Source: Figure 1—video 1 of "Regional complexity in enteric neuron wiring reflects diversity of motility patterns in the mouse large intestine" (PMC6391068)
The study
The authors stimulate one spot of the myenteric plexus (the ganglionated nerve network in the gut wall) in isolated pieces of proximal and distal mouse colon, image calcium in many neurons at once, and ask how the two regions are wired.

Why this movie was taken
It shows the first of two stimulations in proximal colon. The tissue is a circular muscle-myenteric plexus preparation from an adult Wnt1-Cre;R26R-GCaMP3 mouse, in which neural crest-derived cells, both enteric neurons and glia, express the calcium sensor GCaMP3 (greyscale, brighter when calcium rises). A 50 µm tungsten wire electrode on an interganglionic fiber tract near the centre delivers one train (300 µs pulses, 30 V, 20 Hz, 2 s); the time of the train is not stated. Nifedipine limits muscle contraction. Single panel, 5x widefield, room temperature, 2 frames per second, 60 s (clock printed). Scale bar 200 µm.

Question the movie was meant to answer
Does calcium in the cells of the plexus change with focal stimulation of a fiber tract, and if so when and where in the field?

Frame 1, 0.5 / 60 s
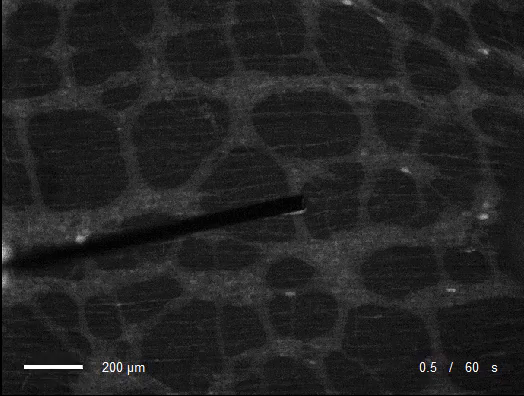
The myenteric plexus here is a net of ganglia joined by interganglionic fiber tracts, lying on circular muscle. Its neurons sense the state of the gut wall, relay signals through synapses and drive or inhibit the muscle, while enteric glia wrap them and respond to the transmitters they release. Both cell types carry GCaMP3, so the broad ganglia and narrower tracts stand out faintly against the meshes, where the muscle cells do not express the sensor. The fine parallel lines crossing the meshes are probably nerve bundles following the circular muscle; if so, the broad ganglionic bands run around the gut and many of the connecting tracts run along it.

The electrode tip rests on one such thin tract between two ganglionic bands. A train there should fire the axons passing beneath it, and calcium would then rise in the cells of those axons and, through synapses, in their targets, with glia possibly following.

At this moment the network looks quiet: ganglia on both sides of the tip share a low, even signal, with no focus of high calcium around it. A few scattered bright spots could be spontaneously active or calcium-loaded cells, or autofluorescent debris; one frame cannot separate these.

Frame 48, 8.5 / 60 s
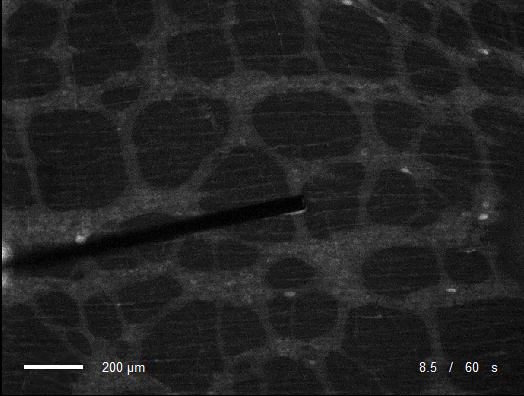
The plexus stays at rest through the first 8.5 s. No ganglion or tract brightens beyond frame-to-frame noise, including the stimulated tract and the ganglia at either end of it, so either the train has not yet been delivered or it has raised no calcium detectable at this magnification. The first is more likely, since a 20 Hz train would be expected to load calcium into nearby cells within a second or so. This stretch therefore serves as the baseline.

The one visible event is a single small spot, a cell or varicosity on the border of the small mesh below the tip, which flashes at about 2–3 s and is gone by 4 s; spontaneous activity is probably sparse rather than absent. The larger scattered bright spots hold steady in place and intensity. That argues against spontaneously firing neurons, whose calcium should rise and fall over seconds, and leaves persistently calcium-loaded (perhaps damaged) cells or autofluorescent material. Weak activity in single cells could still be missed at 5x.

The meshes keep their shape, so the circular muscle is not contracting noticeably, as expected with nifedipine blocking its L-type calcium channels.

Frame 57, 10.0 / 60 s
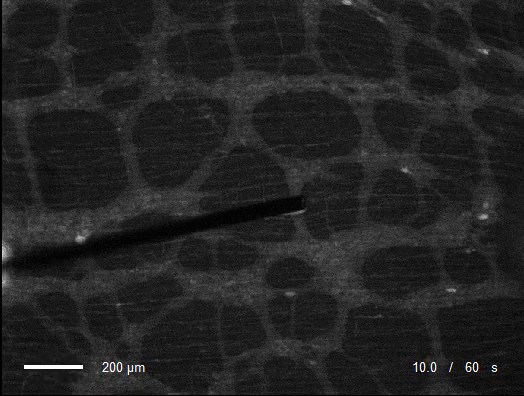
The axons under the electrode are starting to respond, while the more distant plexus is still at rest. Between 9.5 and 10.0 s the stimulated tract gains about 5–9% on both sides of the tip, well beyond its baseline noise. The branch leading up from it gains slightly, and so, at the edge of detection, do the ganglia nearest the electrode. Tracts and ganglia several hundred micrometres away do not change, and no individual cell bodies light up.

This gradient around the tip fits the first action potentials opening voltage-gated calcium channels along the stimulated axons, before enough calcium has accumulated in cell bodies to register. The train has therefore probably begun late in this half-second, although no cue is printed yet.

The wall does not move and the fine fibers crossing the meshes keep their baseline signal, so a shift through focus is an unlikely explanation. The rise is still small, and at 2 frames per second its exact onset within the half-second cannot be placed.

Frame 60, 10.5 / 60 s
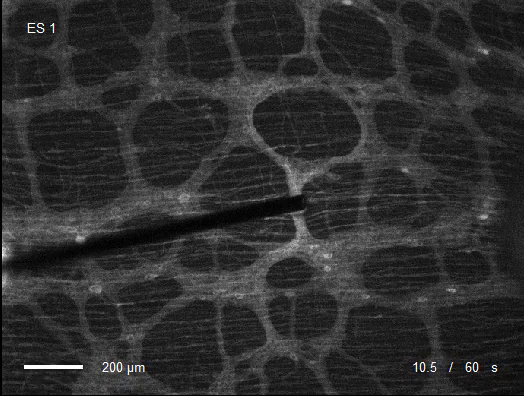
The electrical train is now driving the plexus: the printed "ES 1" cue appears as calcium rises steeply in the stimulated tract on both sides of the tip and in the branches it feeds. The rise is strongest near the electrode and weaker in more distant tracts, so focus drift alone cannot explain it. Axons are probably firing in both directions, with calcium entering through voltage-gated channels.

Individual cell bodies also light up, beside the tract's junction with the lower ganglion and several hundred micrometres away along the ganglionic bands. Several look ring-shaped, as neurons do when the sensor is excluded from the nucleus. Such reach within half a second fits action potentials, whereas glial calcium waves are usually far slower. Antidromic firing and synaptic drive cannot yet be separated.

Fine strands running with the circular muscle brighten too, supporting their identity as nerve fibers, probably including motor axons. The meshes hold their shape, so no contraction is evident.

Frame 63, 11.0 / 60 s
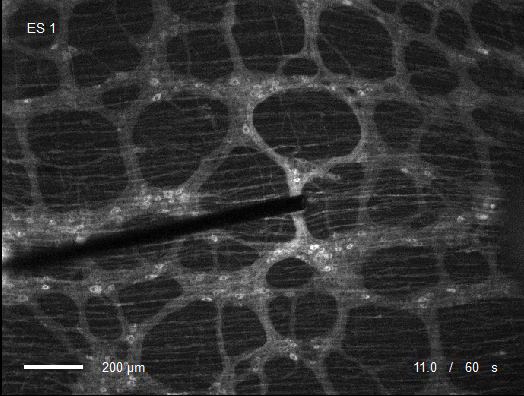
Calcium now rises in neuronal cell bodies across the plexus, so the activity has moved from the fiber tracts into the ganglia. Within half a second, dozens of somata appear, many ring-shaped with dark nuclei. They cluster where the stimulated tract meets the lower ganglion, at its upper branch point, and in ganglionic bands up to nearly 1 mm away. The tract was already bright and changes less, so axonal calcium led somatic calcium, probably because somata fill more slowly as spikes accumulate during the train.

Recruitment is patchy: responding neurons sit among others that stay dim. One band beside the electrode shaft holds a bright cluster although the oblique tract leading toward it brightens only modestly, so a few axons may suffice to recruit it. Antidromic spikes and synaptic drive, in other enteric circuits largely nicotinic, could both contribute; timing at 2 frames per second cannot separate them. A distinct glial response is not evident, and the meshes still hold their shape.

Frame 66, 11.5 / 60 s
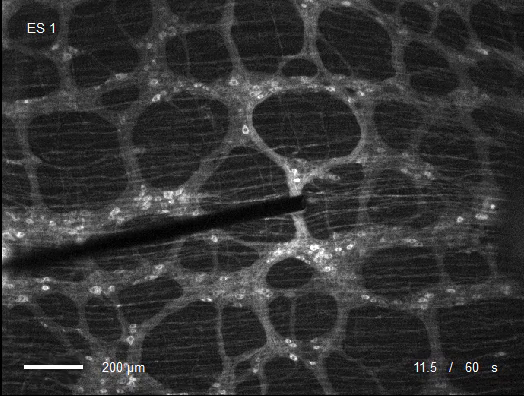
Neuronal cell bodies keep accumulating calcium while the axon tracts level off. The "ES 1" cue is still on, and if the cue marks the 2 s train, neurons are probably still firing and calcium is entering somata faster than it can be cleared. The stimulated tract changes little, so its axons may be near a balance of entry and removal, or the sensor may be near its ceiling there. Tracts far from the electrode already slip slightly, perhaps because some axons stop following every pulse.

Most of the gain comes from neurons that had already responded: the lone cell at the upper-left branch junction brightens sharply around its still-dark nucleus, as do the clusters beside the electrode shaft and below the tip. A smaller number of cells emerge in outlying ganglia and tracts, some about 700 µm or more from the tip. Late arrivals could be synaptically driven, or simply slower to fill with calcium.

Many neighbours stay dim, so recruitment remains selective. No spreading glial wave is evident. The wall has begun to shift by a few micrometres, too little yet to tell contraction from drift.

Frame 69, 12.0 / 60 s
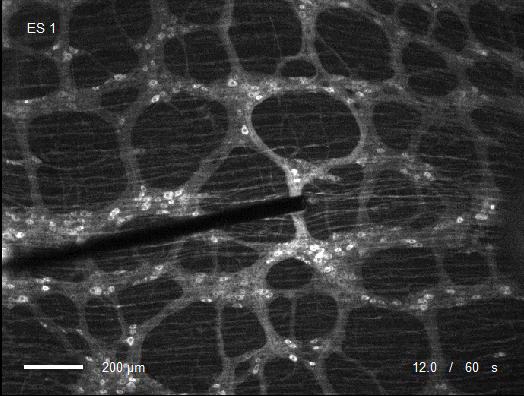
The neurons are still loading with calcium while the tracts hold a plateau, so spike-driven entry probably still exceeds clearance in the somata. The "ES 1" cue remains on. Clusters below the tip and beside the shaft brighten further, as do the lone neuron at the upper-left branch junction and several cells in the band above it, while their nuclei stay relatively dark. Most of these neurons had already responded, so recruitment is slowing and the gain is mainly accumulation. The largely unchanged stimulated tract strengthens the case that axonal calcium reached its plateau first.

The wall above the electrode now shifts slightly: meshes and cells near the upper edge move together by several micrometres, while those below the tip hardly move. This could be weak residual contraction despite nifedipine, perhaps evoked by motor neurons, or passive movement of the preparation. It may also sharpen some distant cells, so apparent newcomers there are uncertain. No glial wave is distinguishable.

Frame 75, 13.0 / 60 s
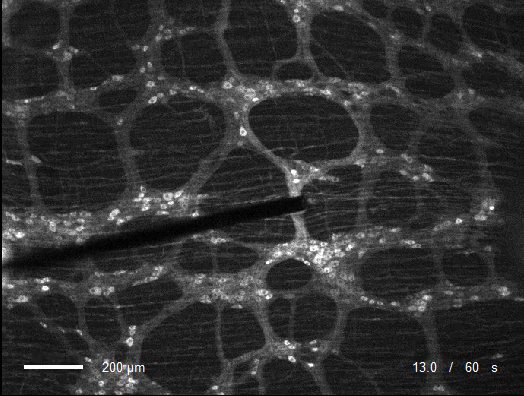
Firing in the axons is probably subsiding while many neuronal cell bodies stay loaded and some are still filling. The "ES 1" cue persists through 12.5 s and is gone by 13.0 s, a span of about 2 s that matches the train. The stimulated tract, its upper branches and the fine fibers running with the circular muscle dim from 12.5 s, though the tract near the tip stays brighter than its neighbours. Somata below the tip, beside the shaft and at the upper-left junction remain bright. Thin axons, with more membrane per volume, probably clear calcium faster.

Some somata, for example one in the ganglion at the bottom of the field, keep brightening past the end of the cue, so part of the network is probably still being driven through synapses rather than directly by the electrode.

The wall above the electrode now moves quickly, reaching about 15–30 µm near the upper edge, both along the circular muscle axis and across it, while tissue below the tip moves about 5–7 µm. This rapid displacement as the neurons fire favors contraction of the muscle despite nifedipine over slow drift. No glial wave is distinguishable.

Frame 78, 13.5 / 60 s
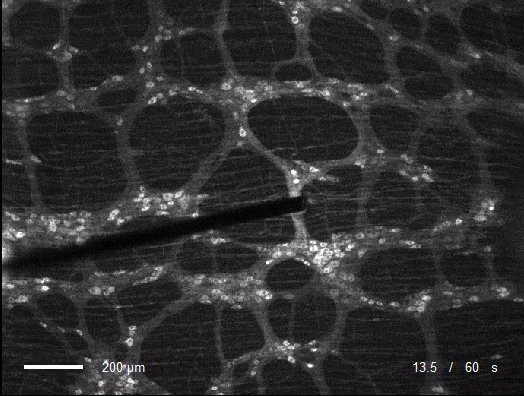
Calcium is leaving the axons while the neuronal cell bodies split into two groups in the first second after the train. The stimulated tract and its two upper branches dim again on both sides of the tip, and the fine fibers crossing the muscle fade. With no further pulses, calcium pumps and exchangers probably now outpace entry, and thin axons clear soonest.

Most early responders hold or begin to fall: the lone neuron at the upper-left junction dims, and the pair just above the tip sits near the display ceiling, where a small change would not show. Other somata are still brightening, including one in the ganglion at the bottom of the field and several in the lower-right ganglion about 500 µm from the tip. Their rise without pulses suggests continued synaptic drive; trains like this one evoke slow excitatory potentials in mouse colon neurons (PMC9232139). No spreading glial wave is distinguishable.

The wall above the electrode moves a few micrometres more, to about 30 µm near the upper right, so the contraction, if that is what it is, is close to its peak.

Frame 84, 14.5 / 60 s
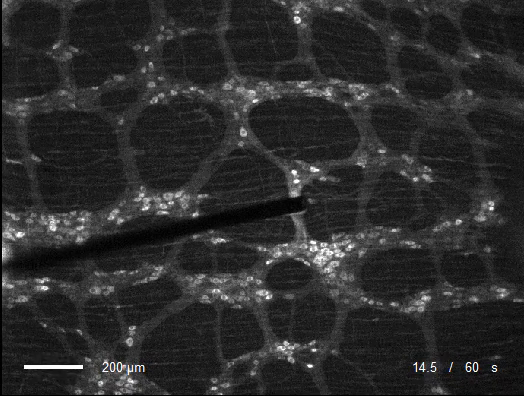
Calcium is now clearing from most of the plexus, with the fiber-rich neuropil falling ahead of the cell bodies, while a minority of neurons is still being recruited. Between 13.5 and 14.5 s the stimulated tract and its upper branches keep dimming, and the haze in the ganglion below the tip fades, so ring-shaped somata stand out more sharply. The lone cell at the upper-left junction and many outlying somata lose signal; the pair just above the tip stays near the display ceiling.

Somata in the ganglion at the bottom of the field, in the lower-right ganglion and on the border of the left mesh below the shaft go on brightening 1–2 s after the train. A fading background alone would not raise their own signal, so they are probably still firing, perhaps under slow synaptic drive.

The upper wall reaches its greatest displacement at about 14 s, roughly 30–40 µm at the upper edge, and is already turning back by 14.5 s. A shift that peaks about 1.5 s after the train and then reverses fits a brief neurally evoked contraction better than drift.

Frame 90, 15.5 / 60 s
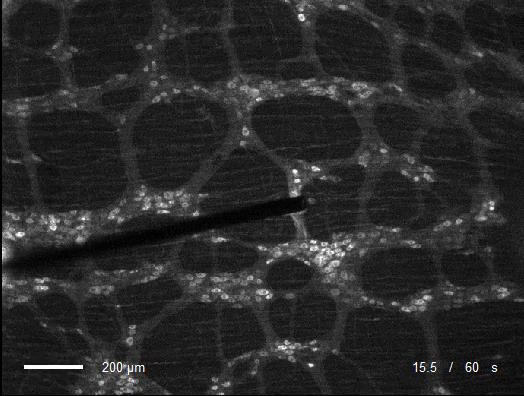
Calcium clearance now dominates in the neuronal cell bodies, about 3 s after the train, though a few neurons are only now reaching their peak. The typical soma has lost about half of its rise. The lone neuron at the upper-left junction dims steadily through the second, many somata in the band above it and beside the shaft fade, and the cluster below the tip loses some signal. The pair just above the tip begins to come off the display ceiling. Pumps and exchangers probably outpace entry in all of these cells.

A minority behaves differently: somata in the bottom ganglion, the lower-right ganglion and the outer edge of the cluster below the tip are still climbing or cresting 3 s after the last pulse. Slow excitatory synaptic drive is a likely cause. The stimulated tract fades further but stays brighter than its neighbours.

The upper wall slides back by about 10 µm, now less than 20 µm from rest, so the muscle is relaxing. No spreading glial wave is distinguishable.

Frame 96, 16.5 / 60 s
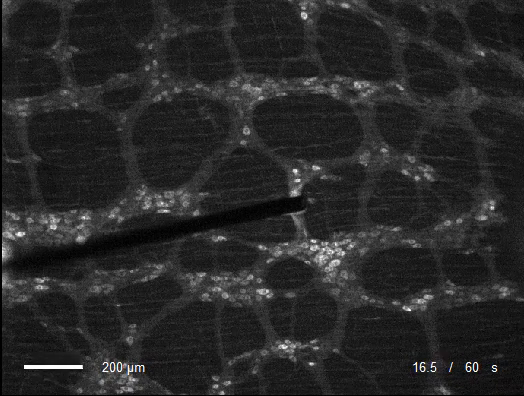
The plexus keeps recovering, with calcium draining from most neuronal cell bodies about 4 s after the train. The lone neuron at the upper-left junction fades further around its dark nucleus, as do somata in the band above it and beside the shaft, and the typical soma keeps only about a quarter to a third of its rise. The cluster below the tip dims visibly too, including cells lining the adjacent mesh, but remains the brightest group. The pair just above the tip now declines as well.

The lower-right ganglion runs late: one cell body there, about 500 µm from the tip, brightens strongly between 15.5 and 16.5 s while its neighbours fade. A rise this long after the last pulse is not slow clearance. Slow excitatory synaptic input or reverberating activity probably drives it.

The stimulated tract still stands out beside the tip, from heavier loading or local injury. The upper wall has returned to within about 10 µm of rest, so the first contraction has largely relaxed. No spreading glial wave is distinguishable.

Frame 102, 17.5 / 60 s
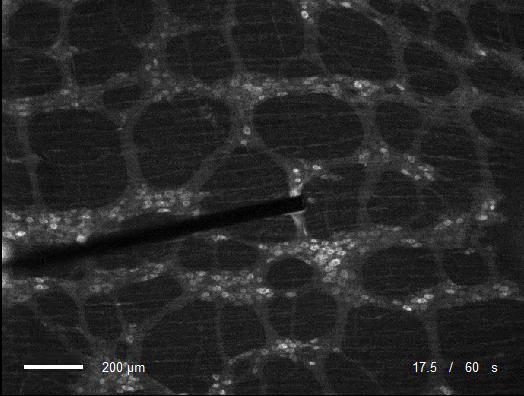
About 5 s after the train, most neurons keep unloading calcium, and only a few late responders remain near their peak. Somata fade between 16.5 and 17.5 s in the band above the electrode, beside the shaft and in the lower ganglia, and the lone neuron at the upper-left junction has lost much of its contrast. The cluster below the tip dims further, its cells still ring-shaped. The pair just above the tip falls clearly, so those cells are recovering slowly rather than being permanently overloaded by injury. The late group in the lower-right ganglion still holds high calcium, showing that neurons in one network follow quite different time courses.

The bright oval cell without a dark nucleus, on the tract bordering the small mesh below the tip, keeps the signal it had before the train, so it is not a responder clearing slowly; damage, persistent loading or autofluorescence fits better.

The upper wall is within a few micrometres of its resting place, completing the relaxation. No glial wave is apparent.

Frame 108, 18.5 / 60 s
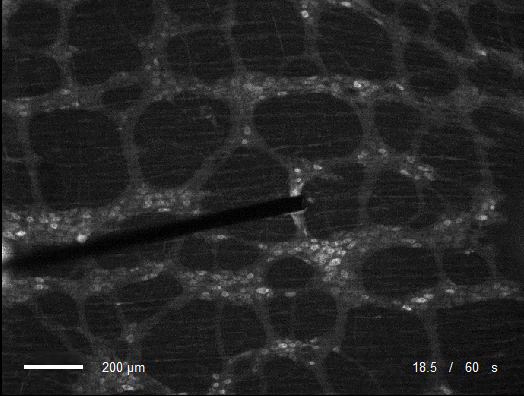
The neurons continue to clear calcium about 6 s after the train, while one small cell begins a separate, delayed rise. Somata fade further in the ganglion beside the shaft, in the band below it and in the cluster under the tip, and the lone neuron at the upper-left junction is now only slightly brighter than its ganglion. In contrast, a compact cell where the stimulated tract meets the lower ganglion starts to brighten between 17.5 and 18.5 s, after its surroundings have dimmed. A small body with a late, gradual rise is what enteric glia usually show (PMC5816811), so glia answering transmitter or potassium released by the axons is a fair guess; a neuron under slow synaptic drive is the alternative.

The stimulated tract remains brighter than other tracts and keeps a fine bright streak below the tip, consistent with heavily loaded or locally injured fibers. The oval cell by the small mesh has not changed.

The wall lies within a few micrometres of rest, so the first contraction is over.

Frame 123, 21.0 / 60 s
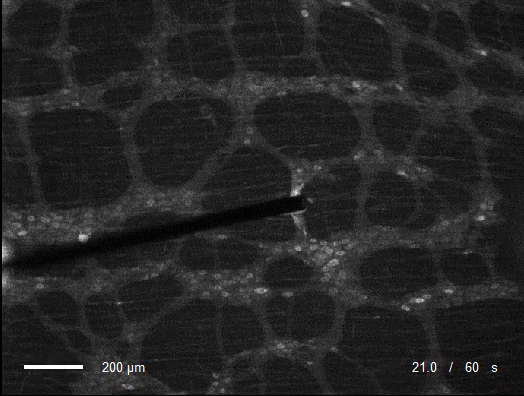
Calcium in most neuronal cell bodies is approaching baseline about 8.5 s after the train, while the delayed cell keeps loading. Somata in the band above the electrode and beside the shaft fade into the general ganglionic signal, the cluster below the tip dims but keeps its rings, and the pair above the tip is almost back to rest. The small group in the lower-right ganglion stays bright because it peaked several seconds later than the rest.

The compact cell at the tract's junction with the lower ganglion brightens further, now with a solid body and no dark nucleus. Its slow climb, out of step with every neighbour, again suggests a glial cell, without proving it. No wave spreads from it.

The stimulated tract hardly dims beside the tip, long after other tracts faded; local calcium loading or damage near the electrode is likelier there than ordinary clearance.

Tissue left of the tip and tissue toward the right edge now both move about 10 µm inward. This converging motion means the wall shortens by about 1% along the circular muscle axis, a second, weaker contraction.

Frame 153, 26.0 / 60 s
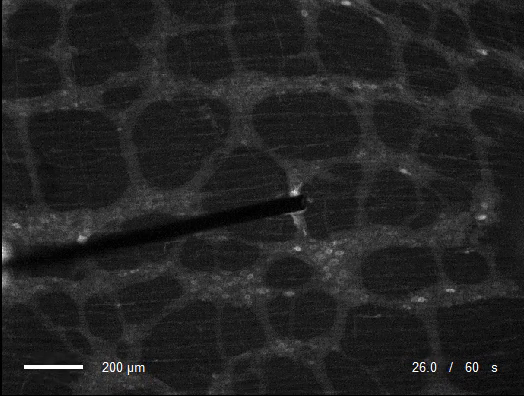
Calcium has returned close to baseline in most of the network about 13.5 s after the train, and the delayed cell reaches its peak. Somata beside the shaft and in the band above the electrode merge into the ganglionic signal, and the pair above the tip is back at rest. The cluster below the tip keeps faint rings, most of its loss coming in the first half of the interval, as expected when pumps and exchangers work against a shrinking load. The late group in the lower-right ganglion is now fading too.

The compact cell where the stimulated tract meets the lower ganglion climbs to a plateau at about 23–26 s, more than 10 s after the train. Such a time course fits a glial response or slow transmitter action better than spike-by-spike loading. The oval cell and the bright spots in ganglia to the right simply keep their pre-train signal. The tract hardly fades beside the tip.

The inward movement on both sides of the tip is greatest at about 21–23 s and has largely reversed by 26 s, so the second weak contraction of the circular muscle has relaxed.

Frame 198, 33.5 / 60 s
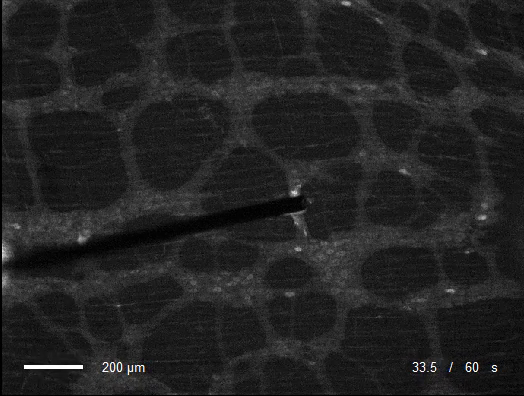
Calcium recovery is nearly complete about 21 s after the train, as the last loaded neurons return toward baseline without any renewed firing. The cluster below the tip fades gradually until its somata are only faint rings, and the late group in the lower-right ganglion loses most of its excess signal, as a delayed response that has run its course would.

The compact cell at the tract's junction with the lower ganglion holds its plateau and then starts to dim. Its calcium therefore rose late and is now being cleared, which rules out permanent overload or autofluorescence; glial or slow synaptic origin remains open. The oval cell by the small mesh and the spots in ganglia to the right match their pre-train signal, so they took no part in the response.

The tract beside the tip fades only slightly and stays well above its pre-train level, consistent with local loading or injury. No spreading glial response appears. The wall moves little, so contraction has subsided.

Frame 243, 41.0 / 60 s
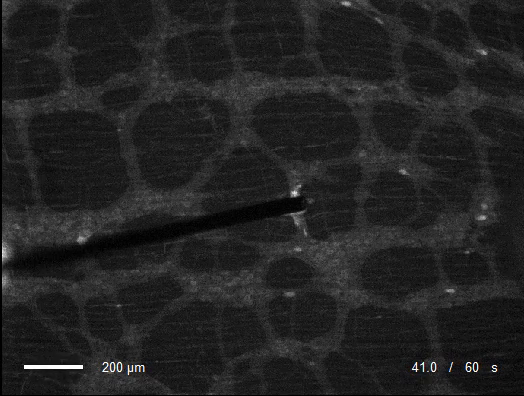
The neurons finish returning to rest in this interval, reaching about 28.5 s after the train with no new network firing. The last ring-shaped somata below the tip fade gradually into the even ganglionic signal, as do the small group in the lower-right ganglion and several cells in the long band above the electrode. This slow tail fits pumps and exchangers removing a small remaining load, and it makes lasting overload unlikely for the responding neurons.

The compact cell at the tract's junction with the lower ganglion continues its slow decline, tens of seconds behind its neuronal neighbours. The oval cell by the small mesh and the bright spots in ganglia to the right do not change, as throughout, leaving damage, persistent loading or autofluorescence possible. The tract beside the tip also stays bright, still suggesting local injury or contact loading.

No delayed wave spreads from the compact cell, though weak glial signals could be missed at 5x. The wall shifts only slightly, without evident renewed contraction.

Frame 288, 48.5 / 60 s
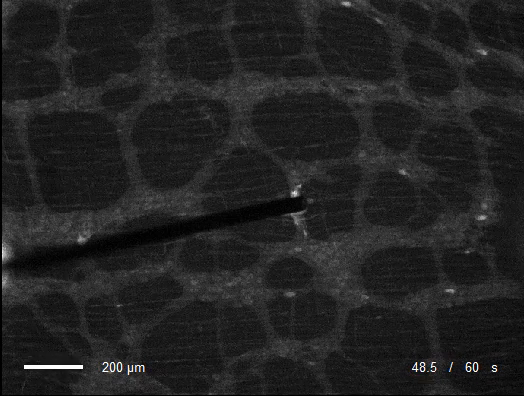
The plexus stays near rest overall, but one cell now becomes active on its own, about 29 s after the train. In the lower ganglion to the right of the small mesh, roughly 390 µm from the tip, a cell body at baseline at 41.0 s lights up by 41.5–42.0 s. Its signal eases until about 46 s, jumps to a higher level at 46.5–47 s, and is still visible at 48.5 s. The same cell had responded within half a second of the train's onset and then returned to rest, so it is probably a neuron; two abrupt steps with slow decays fit two bursts of spikes.

Neighbouring somata stay dim, so this is not a renewed network response. Spontaneous spiking or sporadic synaptic input is likely; a delayed effect of the train is possible but not shown. The event also confirms that single-cell activity can be detected at 5x.

The compact cell at the tract's junction dims further along its slow decline, while the oval cell and the tract beside the tip remain bright. No spreading glial response or evident contraction appears.

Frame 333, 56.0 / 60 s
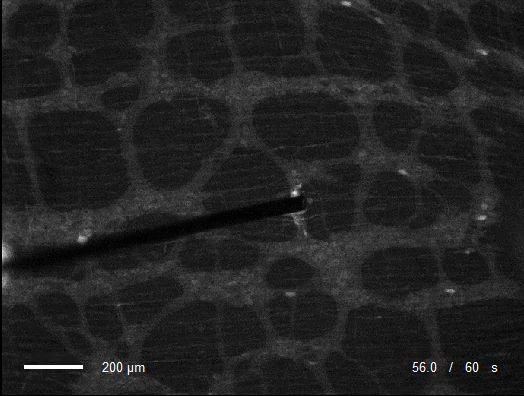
The spontaneously active cell in the lower ganglion returns to rest, leaving the plexus quiet about 43.5 s after the train. Its signal weakens steadily to about 52 s, then fades into the ganglionic background by 56 s with no clear further rise. Spike-driven entry has probably stopped, so pumps and exchangers can clear the load over several seconds, much as in the evoked neurons. Its neighbours never joined in, so this isolated activity did not visibly spread. A second, weaker event may occur at about 50–51 s in a ring-shaped cell at the far left edge, about 1 mm from the tip, suggesting sparse spontaneous firing rather than silence.

The compact cell where the stimulated tract meets the lower ganglion loses more of its delayed rise and is now close to its pre-train level. The oval cell, the other steady bright spots and the tract beside the tip persist. For the tract, local injury or contact loading remains the best guess.

The wall holds nearly still, and no spreading glial wave or renewed network firing is evident.

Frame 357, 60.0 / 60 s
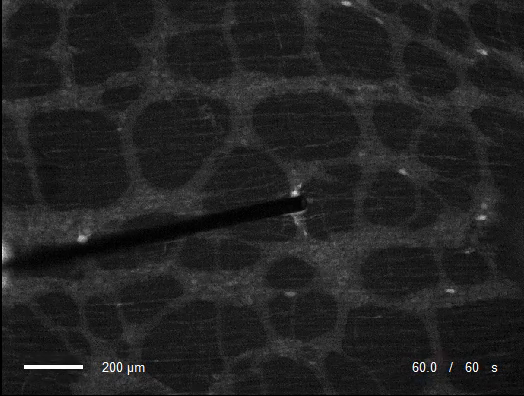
The plexus ends the recording at rest, with no clear calcium event in the last 4 s, about 47.5 s after the train. The ganglion below the tip and the bands around it hold an even signal, and the spontaneously active cell stays silent. The oval cell and the scattered bright spots keep the signal they had before the train; damage, persistent loading or autofluorescence is still a guess for them. Only the tract beside the tip remains clearly above its starting level.

Over the whole movie, one train raised calcium first in the stimulated tract and its branches, then within about half a second in selected somata up to about 1 mm away. Axons cleared soonest, the typical soma lost half its rise about 3 s after the train, and a minority of neurons peaked only 2–5 s after it. One compact cell at the tract's junction rose more than 5 s late and peaked more than 10 s after the train, perhaps a glial cell. The wall contracted twice, peaking at about 14 s and 21–23 s. Synaptic and antidromic recruitment remain unseparated.

